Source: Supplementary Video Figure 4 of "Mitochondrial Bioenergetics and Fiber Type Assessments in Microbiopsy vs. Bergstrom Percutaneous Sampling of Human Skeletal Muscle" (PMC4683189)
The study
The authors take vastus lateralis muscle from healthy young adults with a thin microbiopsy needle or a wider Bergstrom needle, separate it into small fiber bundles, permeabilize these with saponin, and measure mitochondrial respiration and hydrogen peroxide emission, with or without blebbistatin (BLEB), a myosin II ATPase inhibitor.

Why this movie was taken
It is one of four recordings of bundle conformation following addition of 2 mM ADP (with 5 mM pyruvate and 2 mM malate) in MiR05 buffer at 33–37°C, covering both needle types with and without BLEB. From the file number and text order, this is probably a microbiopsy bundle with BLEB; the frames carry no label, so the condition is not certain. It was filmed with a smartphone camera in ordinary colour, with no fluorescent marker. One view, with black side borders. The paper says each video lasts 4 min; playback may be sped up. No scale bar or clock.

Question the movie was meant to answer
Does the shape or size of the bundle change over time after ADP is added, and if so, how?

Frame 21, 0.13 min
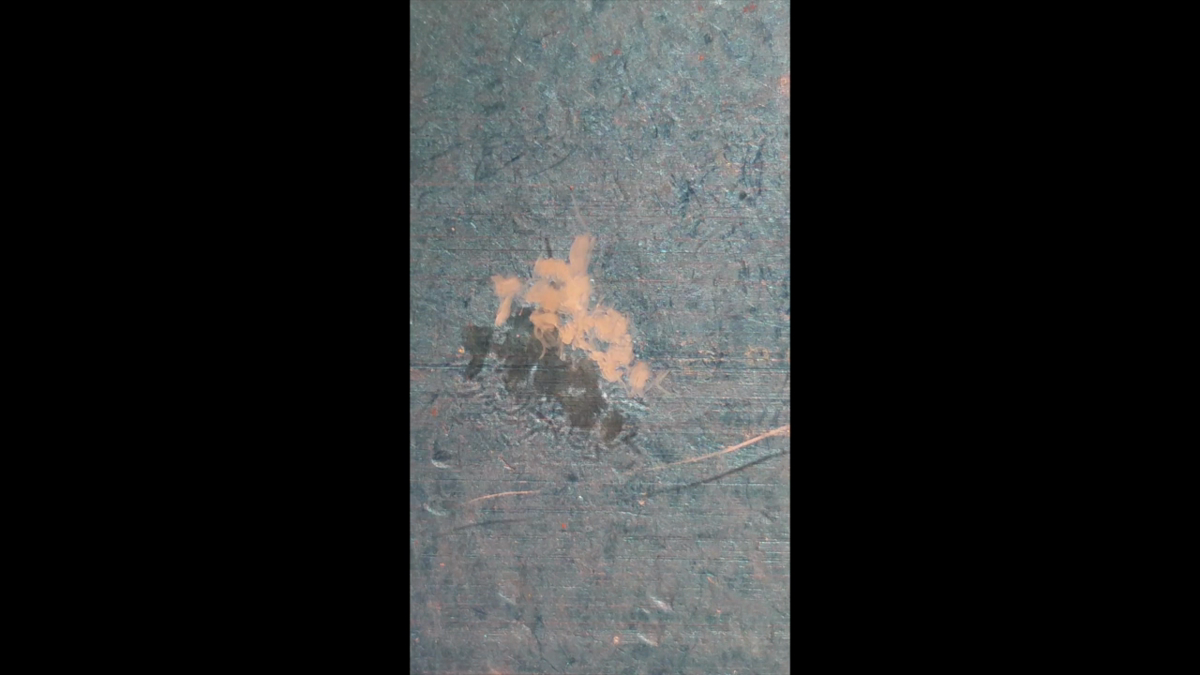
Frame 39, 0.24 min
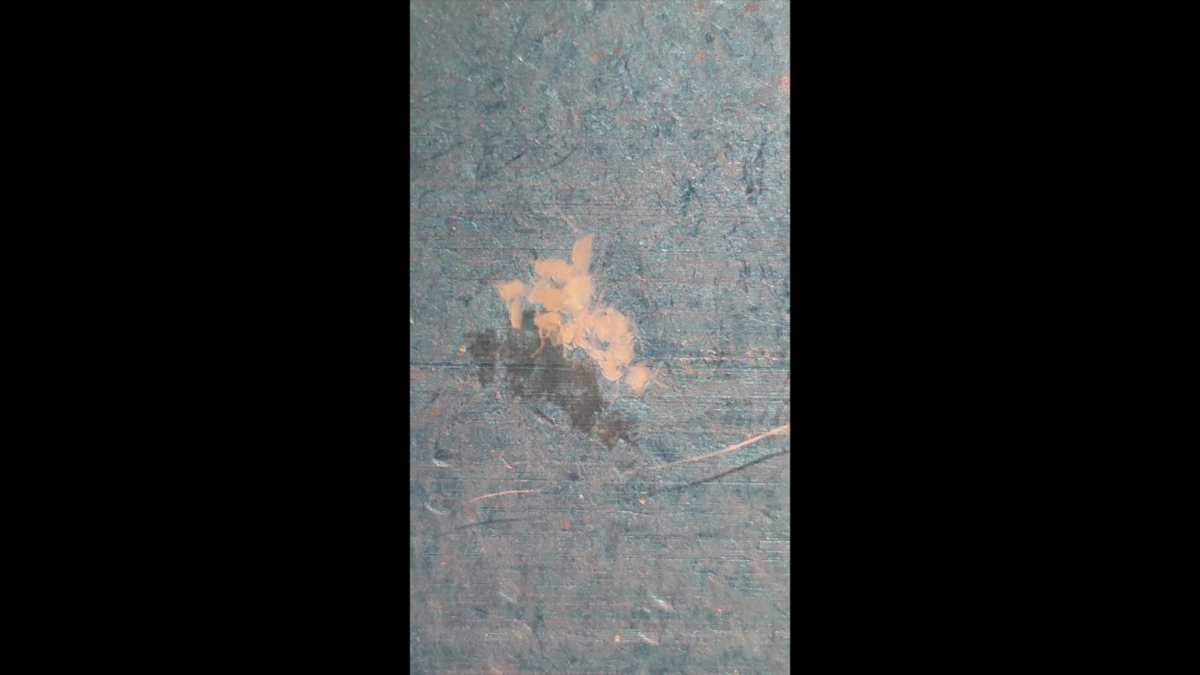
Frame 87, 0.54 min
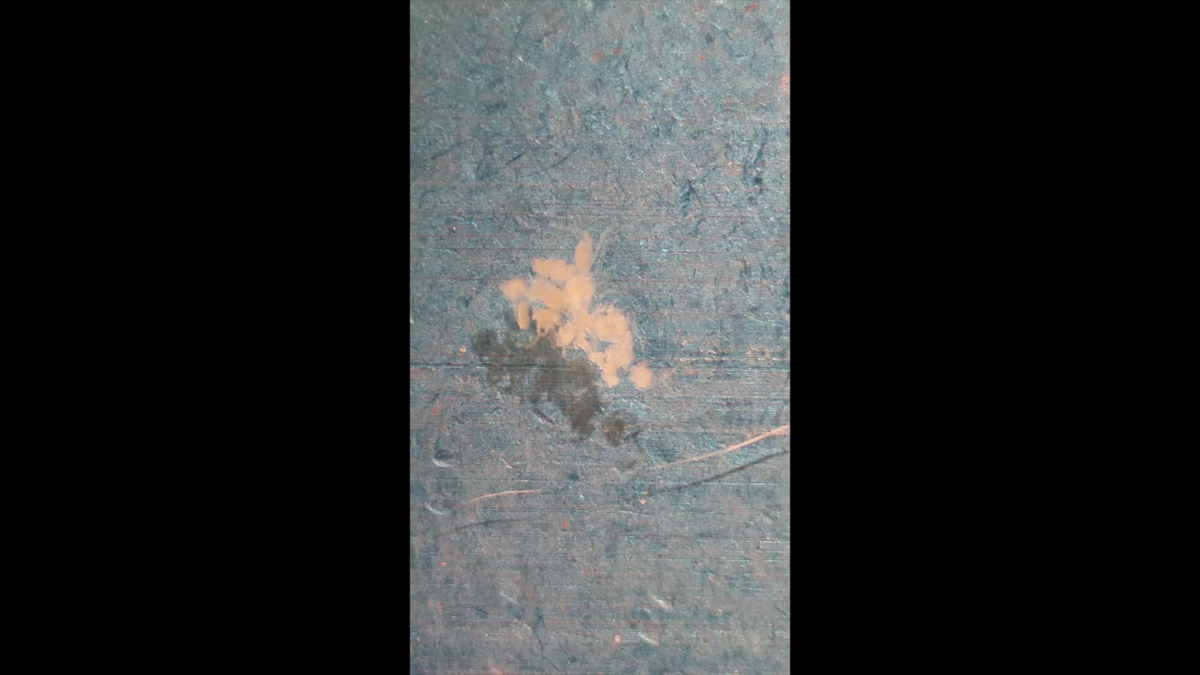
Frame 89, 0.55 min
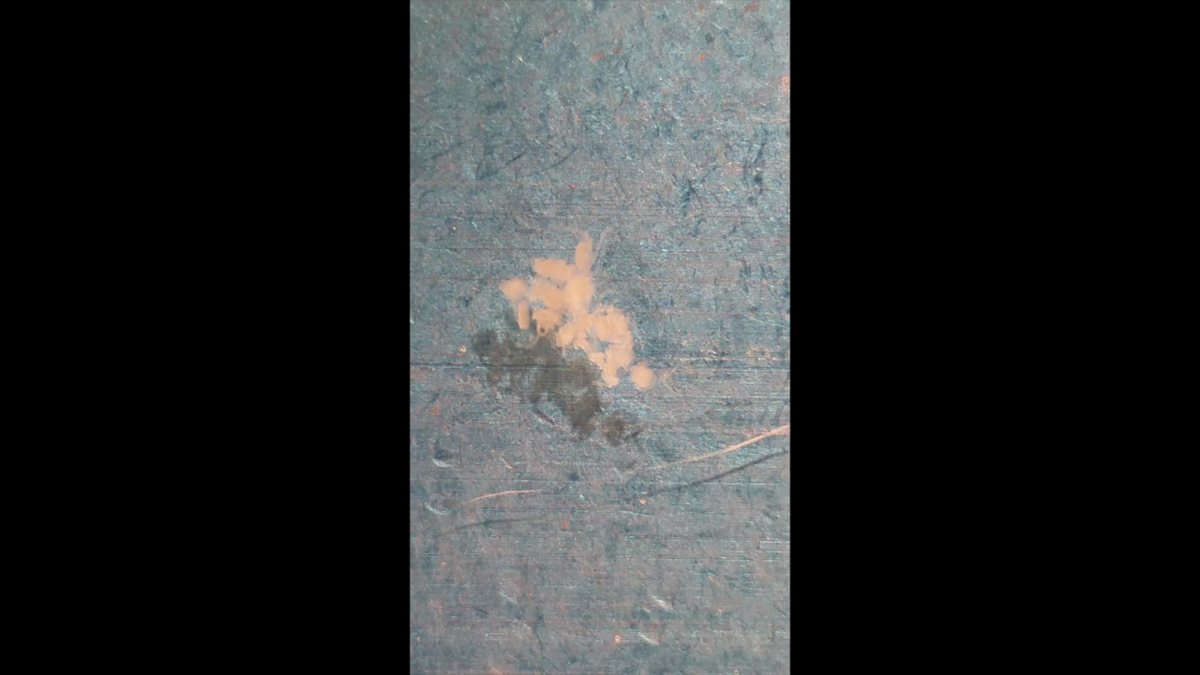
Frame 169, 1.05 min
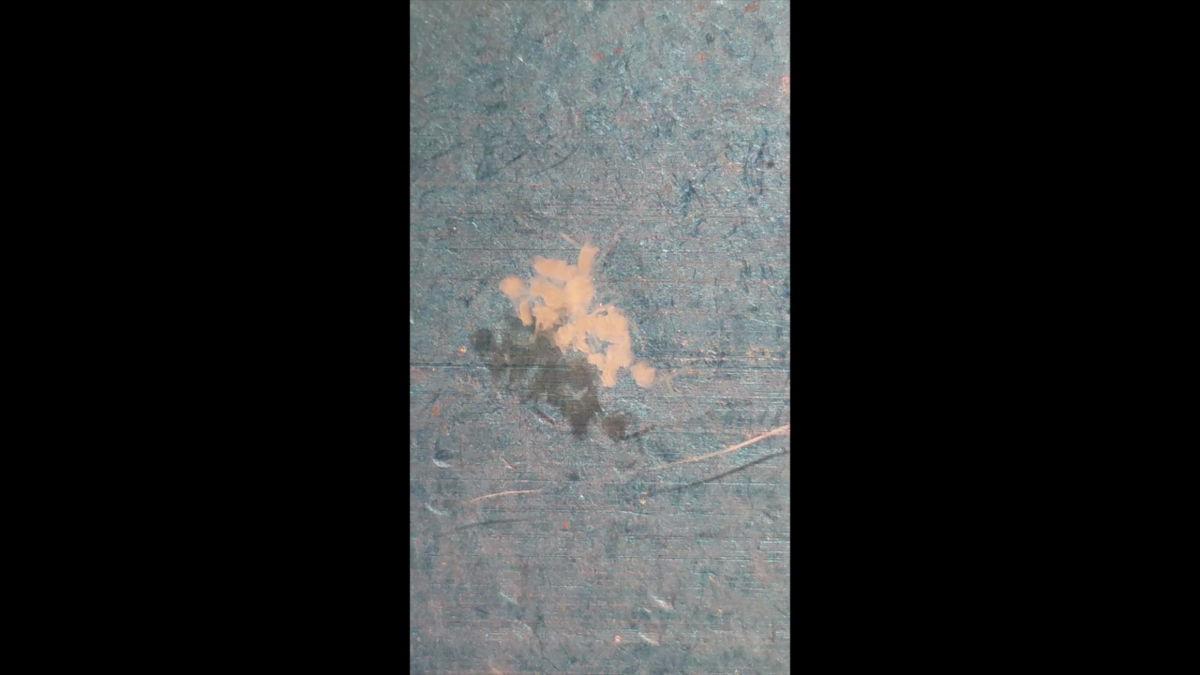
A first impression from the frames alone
Two frayed ends round into smooth balls on thin necks and never reopen, while the distance between them hardly changes. Frames show: the frayed end lobe becomes a compact knob by about 0.54 min. The side tuft becomes a ball mainly between 0.54 and 1.05 min. Both stay balled to 4.00 min, but end-to-end length falls only a few percent. Established knowledge: cut or damaged muscle fibers can hypercontract into clots at their ends, and passive relaxation or flow would usually leave some reopening. Inference: shortening may be confined to damaged free ends, so whole-bundle length would miss it. If blebbistatin is present, either these ends escape inhibition or the rounding is passive folding and sticking.

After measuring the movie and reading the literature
A muscle scrap rounds up despite contraction blocker
In one muscle sample treated with a myosin blocker, which the paper says did not contract, one of two free pieces examined clearly rounded into a ball within about 40 seconds of the ADP drop and stayed round, but whether the muscle pulled itself together or just folded passively was not tested.

What could not be tested comes first. The files contain no ADP-free drop, no view of sarcomeres and only one bundle per condition, so the cause of the rounding cannot be decided.

Movie 4 is captioned as a microbiopsy bundle with 5 uM blebbistatin, and the paper says no ADP-stimulated contraction was seen with the blocker. The first reader saw two frayed ends become balls and stay so.

One of the two clearly does. The side tuft's outer edge goes from two-horned to smooth: its radial variation falls from 0.23 at 0.2 min to 0.09 at 0.68 min and stays at 0.06-0.09 to the end. Its shadow also looks compact, by eye, which argues against tilting. The knob was already compact and on a neck before the drop; it goes from oblong to nearly round with little change in circularity. The tuft-knob distance stays within about 3%, and camera drift is under 2 px.

Bundle area later falls 6-9% (0.70 to 3.95 min, all thresholds). The same measure gives -32% in unblocked Bergstrom, -16 to -18% in unblocked microbiopsy and +12 to +17% in blocked Bergstrom. One lobe of the unblocked microbiopsy also rounds, slowly, while two blocked Bergstrom cut ends stay square, both by eye. This suggests that bundle 4 was not fully relaxed.

Other measurements point the other way. Bundle area rises 0.6-2.5% during the very period when the tuft rounds, and the tuft's mean radius does not shrink. Rounding is faster than in the unblocked lobe, the reverse of what partial block predicts. It follows directly on a drop that throws the bundle about. A rod beside the tuft seems to shorten, but the early part of that change depends on a hidden end and the rod turns.

I therefore put leftover myosin-driven shortening at about 45% and passive folding at about 40%. Blebbistatin's block is known to be incomplete, its binding to skeletal myosin is slow, and ADP can raise tension at low calcium; these make the first plausible without testing it. Damage-specific hypercontraction is not shown, and shrinkage is not confined to the ends.

Neither Figure 1 nor the supplement reports the rounding, though the text says BLEB only 'partially retains' microbiopsy shape. At most this is a small new case of incomplete block, and a reminder that end-to-end length can miss local shape change.

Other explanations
1. Passive folding and sticking after the drop, about 40%. For: the drop rearranges the bundle at frames 9-21, rounding follows at once, filaments sweep around, mean tuft radius is unchanged and bundle area does not fall during rounding. Against: the area keeps falling until about 3 min, well after flow; 0 of 2 Bergstrom +BLEB ends rounded after a similar drop, though those pieces are longer and stiffer, so this is a weak control.
2. Tilt or rolling of a wedge-shaped piece, about 10%. Could explain the knob and the rod. Against: the tuft shadow also becomes compact, by eye.
3. Label error, about 5%. Supplementary Figure 1's caption says BLEB present while the text says absent. Against: caption and text agree for movie 4.
4. Light inactivation of blebbistatin: expected to worsen with time, but change slows; unlikely.
5. Hypercontraction confined to damaged ends (first reader): nothing marks damage, and the later area loss is in the whole bundle, so 'confined' is not supported.

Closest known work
Nearest: PMC4683189 (opened), same movie; reports ADP contraction and its block by BLEB. Left as new: only that one free piece rounds and bundle area falls 6-9% in the movie described as showing no contraction.
PMC13327330 (opened): blebbistatin at 20 uM leaves a little isometric force (about 5% in soleus; 5-18% across three inhibitors in EDL); same idea of incomplete block, but calcium-activated single rat fibres.
PMC9737397 (opened): MgADP raises tension in permeabilized pig myocardium at low calcium; same trigger, no blebbistatin, no shape.
PMC4886532 (opened): slow binding and blue-light sensitivity of blebbistatin; no fibre bundles.
PMC10499977 (abstract only): toxin-induced hypercontraction; different cause.
Perry et al. 2011 and 2012, the earlier reports cited for BLEB block, were not returned by my searches and not read, so novelty is not secure.

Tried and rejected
Tuft segmentation and watershed flipped between tuft and tuft-plus-rod; replaced by edge profiles. Largest-component area jumped when the knob's neck broke at threshold; replaced by total area at four thresholds. Tracking of Video3's square lobe failed, so that comparison is visual. Rod length is downgraded to uncertain. My earlier suggestion that Video2 first compacts and then relaxes is withdrawn: the fall sits in the drop period and area only rises from 0.22 min. Shadow shape and Video2 end shape were never quantified. A check returned nothing.

